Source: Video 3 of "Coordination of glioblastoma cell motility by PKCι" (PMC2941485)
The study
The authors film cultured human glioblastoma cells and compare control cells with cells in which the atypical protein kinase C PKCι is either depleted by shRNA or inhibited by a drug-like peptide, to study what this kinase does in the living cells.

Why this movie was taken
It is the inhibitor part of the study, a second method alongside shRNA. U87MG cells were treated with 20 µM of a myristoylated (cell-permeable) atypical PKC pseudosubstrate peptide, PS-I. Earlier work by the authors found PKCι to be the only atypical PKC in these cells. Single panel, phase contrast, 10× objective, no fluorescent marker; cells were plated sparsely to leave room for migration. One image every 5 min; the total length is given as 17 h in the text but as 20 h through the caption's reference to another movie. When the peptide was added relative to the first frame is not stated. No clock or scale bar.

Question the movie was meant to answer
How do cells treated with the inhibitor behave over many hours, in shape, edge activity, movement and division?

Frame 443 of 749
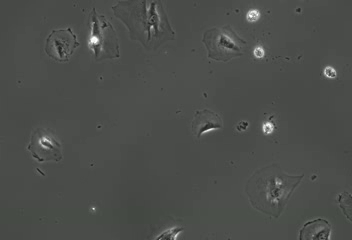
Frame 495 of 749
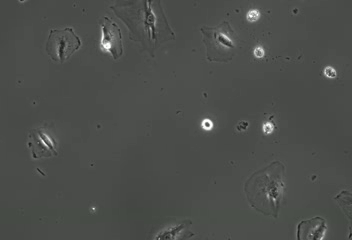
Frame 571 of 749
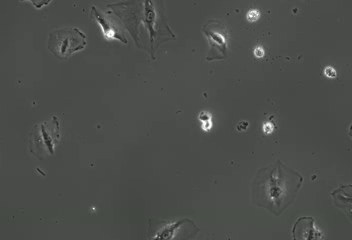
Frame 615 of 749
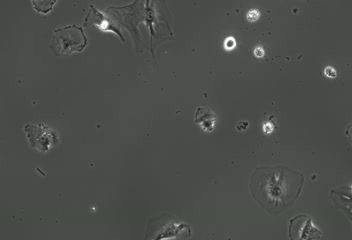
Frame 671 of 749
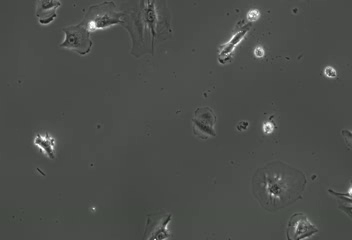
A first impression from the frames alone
Cells divide well off their pre-rounding long axis, in one case almost perpendicular to it. Seen: the upper disc is an upper-left to lower-right spindle just before it balls up (frames 571-576), yet its daughters separate along the other diagonal (640-671). The left-hand cell's ridge is steep or diagonal (491-576, 661-671), and its daughters separate nearly horizontally (747). The central cell's body lies along a shallow arc (443-469), and its lobes stack nearly vertically (555). The cell below the large flat one has an upright ridge (about 533-571) and splits along a shallow diagonal. Known: many adherent cells divide along their interphase long axis or along retraction-fibre memory, and aPKC helps orient spindles in some epithelia through Pins/LGN. Inference: the link between adhesion geometry and spindle may be weakened under PS-I. The main alternative is that the ridge is a poor guide to adhesion memory, because the broad sheets lie on either side of it. Only four divisions are available.

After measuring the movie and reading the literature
Off-axis divisions occur in control cells too
Three of four inhibitor-treated tumour cells divided far off the direction of their central ridge, but five of seven control cells also divided 33-57 degrees off their long axis, so these films do not show that blocking the kinase loosens the link between cell shape and division, nor can they rule it out.

Limits first: there is no vehicle or scrambled-peptide movie and no view of spindles, adhesions or cortical proteins. Only four treated divisions come from one film, and several axes were traced by hand, unblinded. Cause and mechanism are therefore untested.

Adherent cells round up for mitosis and often divide along their former long axis. The first reader saw four PS-I-treated glioblastoma cells depart from this and suggested a weakened link between adhesion geometry and spindle.

The divisions are real. Three of four PS-I cells divide 72-84 degrees from their ridge; the fourth is 26 degrees off, and the upright ridge quoted for it long precedes its rounding. Against the whole outline the differences are 31, 58, 59 and 28 degrees, the last unusable because the cell is round and cut by the frame edge. The central cell is the strongest example: its elongated body is clear and it divides 58-87 degrees away.

Off-axis division is also normal in this cell line. In the shGFP control, five of seven measurable cells divide 33-57 degrees off their outline, among them clean isolated spindles. Two shRNA cells are 34-36 degrees off their ridge. Hand-traced outlines (44 against 36 degrees, p = 0.46) and last shape before rounding (58 against 50, p = 0.60) do not separate treated from control.

Evidence the other way must stand beside this. No control reaches the ridge mismatch of the three treated cells (mean 64 against 33, p = 0.04, uncorrected). If the automatic outlines of a check replace the hand-traced ones for treated cells, their mean rises to about 60 degrees (hand-enumerated p about 0.05), though those masks miss part of one cell. The ridge difference may only reflect flat, disc-like treated cells (inference), but a true effect is not excluded. Conversely, one excluded control at the frame edge was itself strongly off-axis.

Residual elongation of the round cell anticipates the division in the disc and the left cell, but not in control H or shRNA S, so it is no general rule.

The paper counts normal and delayed mitoses and, in the passages and figures read, gives no angles; one Figure 7B control strip shows an off-axis division. The nearest paper describes HeLa cells dividing off a clear interphase axis; another finds shape right within 30 degrees in only 55% of HeLa cells.

Verdict: partly confirmed, a further cell line for a known behaviour; no effect of PKCι on division orientation is established.

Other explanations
1. PS-I weakens shape or adhesion control of the spindle. For: 3 of 4 against 0 of 7 at 72 degrees or more from the ridge; automatic outlines lean the same way (above). Against: 5 of 7 controls also off the outline; hand outline and last shape do not differ; 0 of 2 shRNA divisions near-perpendicular; aPKC kinase activity dispensable for Par-cap spindle orientation in unpolarised mammalian cells (PMC10765089). About 10%. Not excluded.

2. PS-I makes cells flatter and rounder, so the shape cue is weak and orientation nearer random, with no spindle defect. For: PS-I outline aspect 1.07-1.84; near-random orientation in HeLa without a clear long axis (PMC4910015). Against: control aspects overlap (1.45-4.03); two PS-I outlines are poor. About 35% as a contributor, compatible with the main explanation.

3. The rounded cell rolls or rotates after losing attachments. For: the disc's mask axis turns 122, 113, 101, 93, 78, 61 over frames 577-597 and its centre moves about 17 px while round. Against: it then stays 55-72 to division; not tested in the others. About 30% as contributor for the disc only.

4. A late cue in the rounded cell sets the axis. Mixed. For: disc 55-72 (division 63), left 8-20 (division 4), control D within 2-20, J within 2-23. Against: control H 30-44 off, shRNA S 27-48 off, shRNA P 16-26 off, control E 13-30 off until just before the furrow, PS-I lower cell briefly 175-179 (38-42 off); central, A, B, C too round to judge (all). So not a general predictor here.

5. Daughters rotate after furrowing. First anaphase frames were used; the four PS-I axes persist into early telophase within about 15 degrees. Not the main cause, about 5%.

6. Splice, drift, repeats. Repeats come from frame-rate conversion; debris stays fixed. Rejected.

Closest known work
Nearest: PMC12193269 (opened). HeLa: most divide along the interphase long axis but a subset does not despite a clear axis; among 32 cells whose two axes differ by over 15 degrees, division is 42.5 degrees off the interphase axis and 10.4 off the last axis before rounding. Same: off-axis division in unperturbed adherent cells. Differs: in 5 of 5 measured U87MG controls the last shape also misses, by 36-64 degrees.
PMC4910015 (opened): HeLa; shape predicts the axis within 30 degrees in 55.4% of cells; edge retraction and caveolin-1 set it.
PMC7614879 (opened): Ras-V12 severs retraction fibres and changes division orientation; same phenotype type, different cause.
PMC10765089 (opened): Par3 orients spindles; aPKC kinase activity dispensable; engineered caps.
PMC7521479 (not opened; abstract): cortical patterning of the spindle axis.
Left as new: only that U87MG cells behave this way (5 of 7 controls), a further cell line for a known effect. Nothing new is shown for aPKC. No U87 or aPKC-inhibitor division-angle study turned up in checks, a limited search.

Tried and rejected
Automatic outlines (a check returned nothing; a check worked) merged touching control cells and missed the disc's faint sheet; eight cells were therefore hand-traced, unblinded. Excluded: control F (ambiguous axis), G (same cell as E), I (cut by frame edge; roughly 65-85 degrees off its tapering body by checks, so its exclusion makes controls look more aligned), K (already round); shRNA Q and R (long arrest, no clean division). My earlier claim that a late cue survives in general was dropped: a check contains as many mismatches as matches. Tests against a uniform 0-90 distribution are uninformative (p 0.08-0.99).

